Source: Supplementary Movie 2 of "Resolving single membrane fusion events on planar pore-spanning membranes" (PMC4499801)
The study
The authors build a cell-free assay in which a planar membrane carrying neuronal SNARE proteins spans an array of 1.2 µm pores, and use two-colour confocal microscopy to follow how single SNARE-carrying vesicles interact with it.

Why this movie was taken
It is a control experiment. The planar membrane contains the acceptor SNARE complex (syntaxin 1A, SNAP25a and a synaptobrevin 2 fragment), but the giant vesicles used to make it were preincubated with the soluble SNARE binding motif of synaptobrevin 2 (residues 1-96) before spreading. Large vesicles carrying full-length synaptobrevin 2 were added. Green: Oregon Green DHPE, a lipid dye in the planar membrane; the regular discs are freestanding membrane over pores, and the dark areas between are gold-covered rims where the dye is quenched. Red: Texas Red DHPE, a lipid dye in the added vesicles. Both channels are overlaid in one panel. The movie is stated to show 1000 frames covering 109 s; this file has fewer distinct frames, so the exact interval is uncertain. No clock is printed. Scale bar 5 µm.

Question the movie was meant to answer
How do the added vesicles behave at a planar membrane that was preincubated with the soluble synaptobrevin motif?

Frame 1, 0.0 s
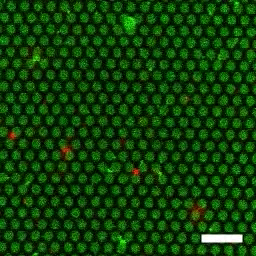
This is a cell-free version of the last step of neurotransmitter release, with a planar membrane standing in for the presynaptic plasma membrane and large vesicles standing in for synaptic vesicles. Syntaxin 1A and SNAP25a, held ready by a synaptobrevin fragment, form an acceptor complex in the planar membrane. Synaptobrevin 2 on an arriving vesicle normally displaces that fragment and zips into a four-helix bundle, which docks the vesicle and can drive the two bilayers to merge. Here soluble synaptobrevin 1-96, which has no membrane anchor, should already occupy those sites, so the experiment asks whether vesicles still bind and fuse without free acceptors.

The planar membrane looks continuous: Oregon Green lipid fills essentially every pore evenly, and the few brighter patches are probably excess lipid or incompletely spread giant vesicles. Texas Red lipid is concentrated in only a handful of spots, so few vesicles are close to the membrane. Some are compact and lie largely over the rims between pores; others, such as the one at lower right, are blurred, probably because they are above the focal plane or moving. In this assay lipid mixing makes a docked vesicle lose Texas Red while planar-membrane lipid enters it and, now away from the gold, becomes brighter [PMC8071798]. One frame shows neither change and cannot separate docked vesicles from ones drifting past.

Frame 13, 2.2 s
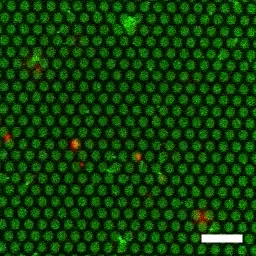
The vesicles are not held at the planar membrane: they wander near it, as expected if soluble synaptobrevin 1-96 already occupies the acceptor SNAREs. The brightest vesicle, left of centre, wanders for about 2 s, then shifts by about a pore diameter in the last step, so its earlier place over a rim was not a docking site. The leftmost and lower-right vesicles blur and fade, then sharpen again, which suggests movement through the focal plane as well as sideways, probably by Brownian motion in solution. The compact central vesicle blurs within 0.4 s, but its haze can be followed until it sharpens again at 2.0 s, about 2 µm away, so it left focus and came back with its lipid.

Texas Red now overlaps Oregon Green where two vesicles lie over pores, but this is probably superposition, not lipid mixing: the brightest vesicle showed similar overlap earlier, lost it over a rim and stayed compact. No pore fills with vesicle lipid, and the planar membrane remains intact.

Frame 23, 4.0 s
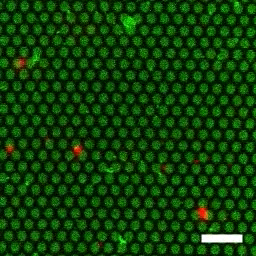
The vesicles keep moving close to the planar membrane without visibly fusing, consistent with acceptor SNAREs already occupied by soluble synaptobrevin 1-96. The lower-right vesicle stays diffuse until 3.7 s, then becomes compact and bright by 4.0 s; the upper-left one does the same as it appears beside the excess lipid. This probably reflects descent into the focal plane: lipid mixing should instead dilute Texas Red into the planar membrane. The central vesicle dims and disappears, probably by drifting out of focus, while the leftmost one dims, then sharpens about 1.4 µm from where it began.

The brightest vesicle remains in focus and ends less than 1 µm from its start, while shifting between pore and rim. That is rather little for a freely diffusing small vesicle, so a large particle, drag near the surface or weak, mobile contact are all possible. Its overlap with Oregon Green comes and goes while its own dye stays concentrated, supporting superposition. No pore retains a spreading Texas Red signal.

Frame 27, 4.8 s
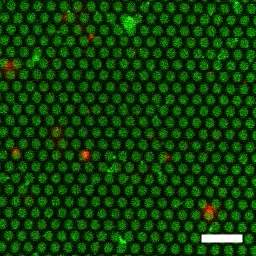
The vesicles are still wandering rather than settling, and none delivers its lipid into the planar membrane, consistent with soluble synaptobrevin 1-96 blocking the acceptor SNAREs. The upper-left vesicle moves away from the excess lipid, blurring and sharpening as it goes, so it was not captured there. The brightest vesicle jumps about 1 µm from rim to pore between 4.2 and 4.4 s, then stays near that pore; the leftmost vesicle moves over a pore only in the last step. Both remain compact, so overlap with Oregon Green still looks like superposition.

The closest thing to lipid mixing is a faint Texas Red haze between these two vesicles, which tints one pore at 4.6 s and is strongest over its neighbour by 4.8 s. A fused vesicle should leave dye spreading from one fixed site, so this is more likely an out-of-focus vesicle, perhaps the one briefly sharp nearby at 4.2 s. Small vesicles also come into focus near the top, but a pause of a few tenths of a second does not establish docking.

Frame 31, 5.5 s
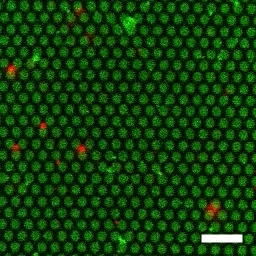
The vesicles are still exchanging between the focal plane and the solution above it, and this interval answers the closest call so far. The faint Texas Red haze over one pore at 4.8 s gathers into a compact vesicle by 5.0 s, slides onto the rim, and by 5.5 s lies about 1.7 µm away. Lipid mixed into the planar membrane could not re-concentrate like this, so at least the main haze was an unfused vesicle out of focus.

The leftmost vesicle, which had been over a pore, nearly fades out at 5.0 s, as a fused one might, but a compact vesicle returns less than 1 µm away by 5.5 s. It is probably the same one, lifted and dropped by Brownian motion. The brightest vesicle stays put until 5.1 s, then moves about 1 µm onto a rim with its dye intact, so its stay at that pore was not stable docking. All this fits acceptor SNAREs already occupied by synaptobrevin 1-96, although weak, transient contacts remain possible.

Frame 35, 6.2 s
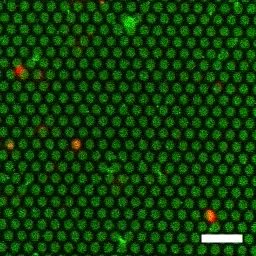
The vesicles keep diffusing independently near the membrane, still without a clear fusion, as expected if synaptobrevin 1-96 occupies the acceptors. The leftmost vesicle fades on its rim by 5.9 s, returns there by 6.1 s and then moves over a pore. The brightest also steps from rim to pore in the last step, about 0.8 µm from its start. The upper-left vesicle ends displaced about 1 µm the opposite way, so a shared flow or drift does not explain these moves. The lower-right vesicle goes from diffuse to compact over a pore, the reverse of lipid release.

The new ambiguous case is the vesicle that gathered from the haze earlier. It is compact on a rim until 5.7 s, then becomes a dim Texas Red haze around the neighbouring pore through 6.2 s. Partial lipid mixing is possible, but the haze extends over the rim, where gold would probably quench dye within the planar membrane, so an unfused vesicle lifting out of focus is likelier.

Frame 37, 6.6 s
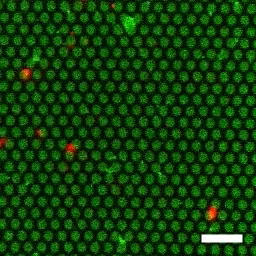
The vesicles keep their own lipid as they move, which again fits synaptobrevin 1-96 occupying the acceptor SNAREs. The leftmost and brightest vesicles, both over pores at 6.2 s, each move about 0.9 µm onto rims by 6.6 s. They stay compact, and the pores they leave show mainly Oregon Green, so that overlap was superposition rather than Texas Red delivered to the planar membrane. The upper-left vesicle goes the other way, from rim to pore, so the vesicles still move independently.

The unresolved haze near these vesicles thins by 6.4 s, then a small compact spot appears on the adjacent rim by 6.6 s. It is probably the same vesicle returning to focus, which weakens the partial-mixing reading, though a new arrival cannot be excluded. The lower-right vesicle stays bright near one pore, but its elongated outline changes orientation, perhaps because it is a tumbling cluster or moves during the scan; lingering there does not establish docking.

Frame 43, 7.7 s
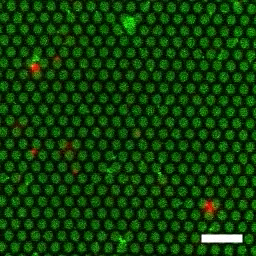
The vesicles still pass over the membrane without depositing lipid, consistent with synaptobrevin 1-96 occupying the acceptor SNAREs. The small vesicle that had reappeared on a rim gives the clearest case. It fades at 7.2 s, returns at 7.3 s, tints a pore at 7.5 s as lipid mixing might, and by 7.7 s is compact on a rim beyond, about 2.4 µm from its start. That pore is left with mainly Oregon Green, so the vesicle probably only crossed above it.

The brightest vesicle stays compact until 7.2 s, then dims into a broad haze by 7.7 s. Because its Texas Red spreads over quenching gold rims as well as pores, it has probably lifted out of focus, though fusion is excluded only if it re-forms. The upper-left vesicle moves about 1 µm in the last step, back beside the excess lipid it visited before, still compact. A faint tint over one central pore is new and, in a single frame, uninterpretable.

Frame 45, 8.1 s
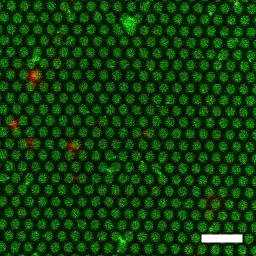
The vesicles continue to rise and fall near the membrane with their lipid intact, as expected if synaptobrevin 1-96 occupies the acceptor SNAREs, and two doubtful cases now look like unfused vesicles. The brightest vesicle's broad haze gathers again from 7.9 s and is clearly more concentrated by 8.1 s, about 0.5 µm away. Lipid dispersed in the planar membrane would not do this. The tinted central pore returns to mainly Oregon Green as a compact spot appears beside it, probably a small vesicle that had been passing over.

The upper-left vesicle leaves the excess lipid again, blurring around a pore at 7.9 s and partly sharpening by 8.1 s. The lower-right vesicle is the new candidate for fusion: its compact signal spreads over a pore at 7.9 s and nearly vanishes by 8.1 s. Its remaining Texas Red is more evident over quenching rims than in the pore, so it has more probably lifted out of focus, ending its long stay there.

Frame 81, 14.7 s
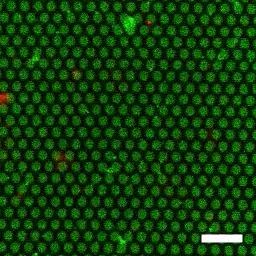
The vesicles near the membrane turn over without accumulating, which is what weak or absent docking predicts when synaptobrevin 1-96 occupies the acceptor SNAREs. The lower-right vesicle's haze fades by 10.3 s, leaving mainly Oregon Green in the pores beneath it. The upper-left vesicle moves about 2.5 µm by 9.2 s, is compact at 9.9 s, then broadens into a haze and is gone by 11.4 s. A small vesicle right of centre gathers from a haze by 9.9 s, hovers within about 1 µm and blurs out after 11.0 s, while a bright one enters at the left edge by 14.5 s.

The brightest vesicle is the exception. It can be followed without a break, staying within about 3 µm of its starting point while it crosses pores and rims, and it blurs and sharpens repeatedly: it tints a pore at 10.3 s but lies compact on a rim by 11.4 s, so its lipid was not delivered. It diffuses at about 0.4 µm²/s. In related work, vesicles docked over rims were immobile, although those docked over a pore could still move [PMC8071798], so its crossing of rims argues against tight docking. By 14.7 s it is a haze over rims and pores, probably out of focus.

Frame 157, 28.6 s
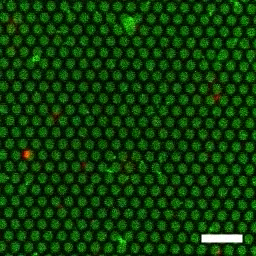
The brightest vesicle stays near the membrane but is not anchored, consistent with synaptobrevin 1-96 occupying the acceptor SNAREs. Its haze at 14.7 s is a compact vesicle again by 14.9 s, so it had not fused. It then wanders over pores and rims, apart from a short dim spell near 20.6 s, and ends more than 4 µm from its start, still concentrated in Texas Red. It does not pause: near 22.4 s it is about 1 µm from places it occupies at 21.7 and 24.0 s. It diffuses at about 0.36 µm²/s, which is slow for a small free vesicle, so large size and surface drag are probable; crossing rims argues against docking.

The left-edge vesicle disappears by 19.3 s, and smaller ones come and go. Two pores that are briefly tinted were under passing vesicles: the haze left of centre at 21.7 s is compact by 22.0 s, and the one right of centre at 24.0 s is compact by 24.6 s. The second vesicle then gives the firmest visit, holding within about half a micrometre at a pore edge until 25.5 s. It blurs, returns briefly at 26.0 s and fades, and no extra Oregon Green appears in it, so a transient contact is possible but fusion is unlikely.

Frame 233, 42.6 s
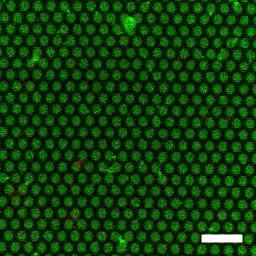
The brightest vesicle finally leaves the membrane, so its long stay was not stable docking, consistent with synaptobrevin 1-96 occupying the acceptor SNAREs. It dims from 29.2 s and by 30.1 s is a broad haze. That haze drifts over rims and pores for about 3 µm, brightening slightly and fading again, and is lost near 34.5 s. Texas Red mixed into the planar membrane would not travel as one patch, so the vesicle has most probably lifted out of focus.

A more conspicuous signal at 31.0 s lies about 5 µm from it and belongs to two smaller vesicles that came together there from 30.1 s. One of them is probably the compact vesicle on a rim, left of centre, at 33.2 s; it wanders off and fades by 34.5 s, so the compact vesicle near that rim site at 40.2 s is a separate visit. At lower left another vesicle gathers from a haze by 34.7 s, some 5 µm from the fading haze and so probably a newcomer. It wanders there, repeatedly blurring and sharpening, to the end of the interval. One at the lower edge stays near the excess lipid until 40.2 s but keeps moving. By 42.6 s only weak signals remain, and the planar membrane is intact: bound vesicles do not accumulate.

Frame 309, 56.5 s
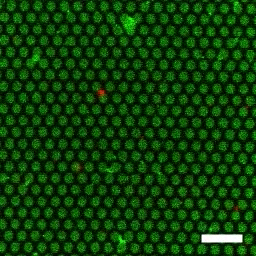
Vesicles still reach the planar membrane but do not accumulate there or fuse visibly, consistent with synaptobrevin 1-96 occupying the acceptor SNAREs. The best candidate for lipid mixing is a pore right of centre, tinted by Texas Red at 47.2 s. A single vesicle explains it: a haze there at 44.6 s is compact at 45.7 and 46.8 s, tints the pore as it blurs, is compact again at 47.5 and 48.6 s, and then drifts off. It sharpens again at 51.2 s, and the hazes at 51.9 and 54.1 s are the same vesicle moving about 2.5 µm; it fades by 56.5 s. Lipid delivered to the membrane could not gather again like this.

Left of centre, Texas Red marks almost the same spot at 42.6 and 56.5 s but not continuously between, and the first vesicle there keeps moving, so revisiting is likelier than docking. A bright, compact vesicle lies on a rim at 56.5 s. It gathers from a haze at 54.5 s, tints a pore near 56.0 s and has moved about 2.4 µm, so it is not bound to that rim. It may be the haze seen nearby at 51.9 s, though that one became too faint to follow.

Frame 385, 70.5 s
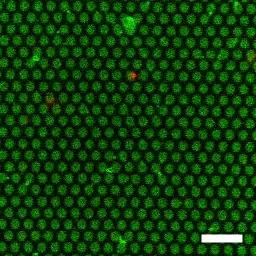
The vesicle on the rim at 56.5 s was not docked, as expected if synaptobrevin 1-96 occupies the acceptor SNAREs. It shifts about 1 µm to a pore edge by 58.9 s, becomes a faint Texas Red haze from 59.8 s, and is compact again at 61.3 s. It blurs and sharpens several more times, lying compact on a rim at 65.9 s, and drifts as a faint haze from 68.4 to 69.3 s before ending compact at a pore edge, about 4 µm from its start. Because the haze can be followed across each dim spell, this is most probably one vesicle rising and falling through the focal plane; lipid lost by fusion would not re-concentrate.

A second vesicle, to its left, travels about 4 µm from 61.1 to 70.5 s, again blurring and sharpening. The two move in similar directions after 65.9 s, but vesicles followed together in that period show no net drift beyond their scatter, so Brownian motion is enough. Vesicles at the lower edge and lower right appear only briefly. No pore stays filled with Texas Red.

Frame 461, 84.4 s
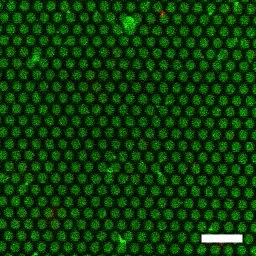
Vesicles keep arriving and leaving without a stable bound population building up, as expected if synaptobrevin 1-96 occupies the acceptor SNAREs. Of the two vesicles present at 70.5 s, the right one drifts about 2 µm and fades as a haze by 72.8 s, while the left one is probably the compact vesicle that wanders nearby until 74.8 s and is then gone.

A much larger particle, perhaps a giant vesicle or a cluster, makes the most striking visit. It gathers from a haze at lower left at 75.4 s, appears nearly 2 µm across and bright at 76.3 s, and is a haze again by 76.7 s, fading after 79 s. It leaves no lasting Texas Red patch, so it probably dipped into focus and lifted away.

Near it, a smaller vesicle that is compact at 72.9 s blurs over rims and pores about 3 µm away at 75.1 s, then sharpens at 77.8 and again at 80.4 s, keeping its Texas Red. It fades by 81.5 s; the haze nearby at 84.4 s may be its return. A vesicle at upper right stays compact from 74.1 to 76.3 s while travelling about 3 µm, then dims to a faint haze by 77.4 s without a lasting tint, so defocus is likelier than fusion. The planar membrane remains intact.

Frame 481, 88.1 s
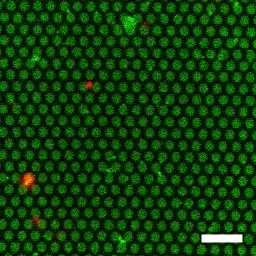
The vesicles keep returning from solution without lasting capture or lipid transfer, as expected if synaptobrevin 1-96 occupies the acceptor SNAREs. The best fusion candidate, left of centre, tints one pore at 85.7 and 86.2 s, as mixed lipid might, but it is compact at 85.5 s and again at 86.0 s, between the two tints. It then becomes a haze partly over rim by 86.8 s and is compact once more by 87.7 s, staying so on a rim at 88.1 s. Its first pore is then mainly Oregon Green, so it was hovering there in and out of focus with its lipid retained.

At lower left, the haze from 84.4 s wanders and gathers into a compact vesicle by 87.5 s, about 2 µm from where it began, supporting the earlier reading that it was an unfused vesicle. Above it, a large, bright particle emerges from a faint haze between 86.8 and 87.5 s, then moves more than 1 µm onto a pore by 88.1 s. It is about as large and bright as the particle that dipped into focus nearby at 76.3 s and is probably the same one returning. Its strong overlap with Oregon Green is probably superposition on membrane that already carried excess lipid, but this single frame at the pore cannot exclude contact or early mixing.

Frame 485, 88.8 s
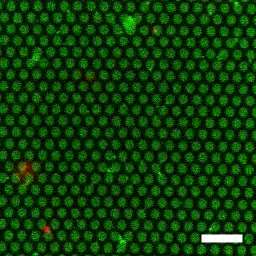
The vesicles rise and fall independently near the membrane, with no clear fusion, consistent with synaptobrevin 1-96 occupying the acceptor SNAREs. The large particle stays bright on its pore until 88.3 s, then dims and broadens by 88.6 s into a haze centred about 1 µm away. Its Texas Red lies over quenching rims as well as pores, while its former pore is mainly Oregon Green beside the excess lipid that was already there. It has therefore probably lifted away, and its strong overlap was superposition; some lipid transfer is excluded only if it re-forms intact.

The left-of-centre vesicle also fades from compact to haze and faintly tints a neighbouring pore by 88.8 s, which is probably defocus again but unresolved. The lower-left vesicle crosses pore edges and ends compact on a rim about 1.6 µm away, its dye retained. A small vesicle near the upper excess lipid brightens on a rim, then moves to a pore edge, so it too is not anchored.

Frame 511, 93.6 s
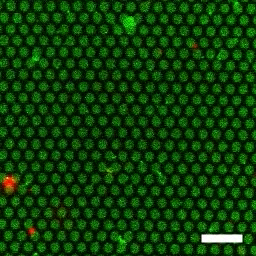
The large particle has not fused: its haze at 88.8 s gathers into a compact, bright body over a pore by 89.5 s, disperses again at 90.5 and 91.2 s, and is concentrated once more by 91.9 s. It then moves more than 3 µm along the membrane, leaving pores that show mainly Oregon Green. This settles the doubt from the last note: the particle was repeatedly leaving and re-entering focus with most of its lipid retained, although a small transfer could go unseen. Such mobility fits acceptor SNAREs already occupied by synaptobrevin 1-96.

The lower-left vesicle dims, sharpens and ends about 1.8 µm away, still compact. What is probably one small vesicle leaves the upper excess lipid and travels about 5 µm. The left-of-centre haze fades without leaving a lasting tint, so escape is likelier than fusion. Texas Red newly overlaps a strand of excess lipid near the centre at 93.6 s; one frame cannot separate contact from superposition.

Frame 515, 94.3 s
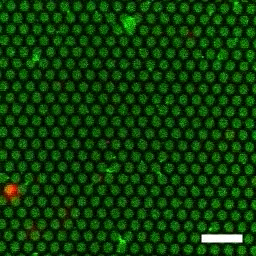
The vesicles keep their lipid while moving over the membrane, consistent with synaptobrevin 1-96 occupying the acceptor SNAREs. The Texas Red overlapping the central strand of excess lipid at 93.6 s is now better explained: by 93.8 s a small vesicle sits on the rim beside it, the strand shows mainly Oregon Green, and by 94.3 s what is probably the same vesicle is a faint spot about 1.4 µm away. That was superposition or brief contact, not capture.

The large particle stays bright and compact as it moves about 1 µm from a pore edge onto a pore, where overlap with Oregon Green increases again without its dye dispersing. The lower-left vesicle stays compact until 93.8 s, then becomes a faint haze by 94.1 s. The haze lies partly over quenching rims, so the vesicle has probably lifted out of focus, although fusion is excluded only if it re-forms. One pore at right is newly tinted at 94.3 s, which alone cannot distinguish a passing vesicle from lipid mixing.

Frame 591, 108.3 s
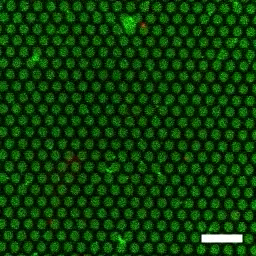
Vesicles are still exchanging with the solution, and near the movie's end no bound population has built up, as expected if synaptobrevin 1-96 occupies the acceptor SNAREs. Two hazes lie at lower left at 94.3 s. The outer one, left by the vesicle that was compact until 93.8 s, drifts about 2 µm and fades by about 98 s without sharpening, so its lifting away is probable rather than proved. The inner one belongs to another vesicle: it gathers by 95.8 s, is compact at 96.7 s, blurs from 98.0 s, sharpens again at 101.3 s and returns to a faint haze from about 102.4 s, so it had not fused.

The large particle stays bright until about 95.8 s, then spreads into a haze that drifts over rims and pores and fades by about 97.4 s; it lifts off without leaving a patch of its lipid. The pore tinted at right at 94.3 s proves to be beneath a vesicle that is compact by 94.7 s and mobile until about 97 s. A bright vesicle enters at the lower edge near 99 s, wanders over pores and rims for about 4 s and leaves by the same edge at 103.3 s. A small one newly beside the upper excess lipid cannot be called docked.

The planar membrane remains intact. This control alone shows transient visits; attributing them to SNARE blockade requires comparison with unblocked membranes.

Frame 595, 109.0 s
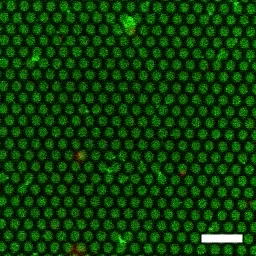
The vesicles end the movie as they began it, moving over the planar membrane with their lipid intact, as expected if synaptobrevin 1-96 occupies the acceptor SNAREs. The clearest case is a vesicle left of centre: its haze gathers by 108.4 s, disperses at 108.6 s, then concentrates again by 109.0 s, about 1 µm from its start. Mixed lipid could not do this, so it is probably bobbing through focus.

The small vesicle beside the upper excess lipid travels about 1.6 µm to that lipid's lower edge, so it had not docked; whether it now touches the lipid is unclear. At right, a vesicle fades and is probably the one compact at a pore edge about 1.8 µm away. A larger particle at the lower edge ends diffuse over rims and pores, too late to judge its fate.

These last encounters are brief and show no clear fusion. They cannot rule out weak contacts, small lipid transfers below detection, or events shorter than the interval between frames.

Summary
This cell-free system imitates the final step of neurotransmitter release. Synaptobrevin 2 on vesicles would normally zip with syntaxin 1A and SNAP25a in the planar membrane, docking the vesicle and helping the bilayers merge. Here soluble synaptobrevin 1-96, which has no membrane anchor, should already fill those acceptors.

Vesicles reached the membrane throughout but did not accumulate; detected vesicle signals fell from about 7 per frame in the first fifth of the movie to about 3 in the last. They moved between pores and rims and passed in and out of focus, usually re-forming as compact spots. The brightest vesicle could be followed almost frame by frame for 30 s, wandering several micrometres; it then became a drifting haze and was lost near 34.5 s. A much larger particle dipped into focus at 76.3 s, and probably the same one returned at 87.3 s, blurred and re-formed repeatedly, moved over 3 µm by 93.6 s and lifted off after 95.8 s. At 109.0 s a few scattered vesicles remained, and the Oregon Green membrane was still intact.

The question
The vesicles visited transiently, stayed mobile and neither docked stably nor visibly fused. The movie answers clearly for docking: no bright spot stayed within 0.3 µm for longer than about 1.7 s, and after 9 s a vesicle signal was found at the same place in only about 1% of cases or fewer. In Supplementary Movie 1, made the same way without the block, about 40% of signals were still in place after 10 s, many stayed for over 20 s, and their number grew. It answers well, though not completely, for fusion. Hazes that re-concentrated at 4.8–5.0, 47.2–47.5, 85.7–86.0 and 88.8–89.5 s argue against complete lipid mixing. In Movie 1 some docked spots gained strong, lasting Oregon Green, the sign that planar lipid has entered a vesicle [PMC8071798]; no lasting gain appeared here. The file keeps fewer frames than were recorded, so very brief events and small lipid transfers could go unseen. The comparison supports SNARE blockade as the cause, as does the authors' report of the same result without SNAP25a, but it rests on one recording of each kind and vesicle density may differ.

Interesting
1. The brightest vesicle stayed near the membrane for about 30 s, diffusing at about 0.35 µm²/s with no sign of confinement to a pore over 4 s. That fits a large particle slowed by the nearby surface. Vesicles docked over pores in this system diffuse about as fast (0.42 µm²/s), but those docked over rims are immobile [PMC8071798], and this one crossed rims freely, so I have low confidence in contact. Fast tracking of vesicles with and without synaptobrevin 2, over SNARE-free membranes, would separate these.

2. The large particle at 76.3 and 87.3–95.8 s and the elongated one near 6.2 s suggest that vesicles vary in size or cluster. I am moderately sure of the heterogeneity, but not of clustering. Light scattering or cryo-electron microscopy of the vesicles would test it, as would mixing two vesicle dyes.

3. Vesicles shine brightly over gold rims (0.0 s, for example), although planar-membrane dye is quenched there. Most of their lipid probably lies beyond the quenching range, so rim brightness might report height. I am moderately confident, since height and focus are confounded. Calibrated z-stacks or fluorescence lifetime measurements over gold would test this.

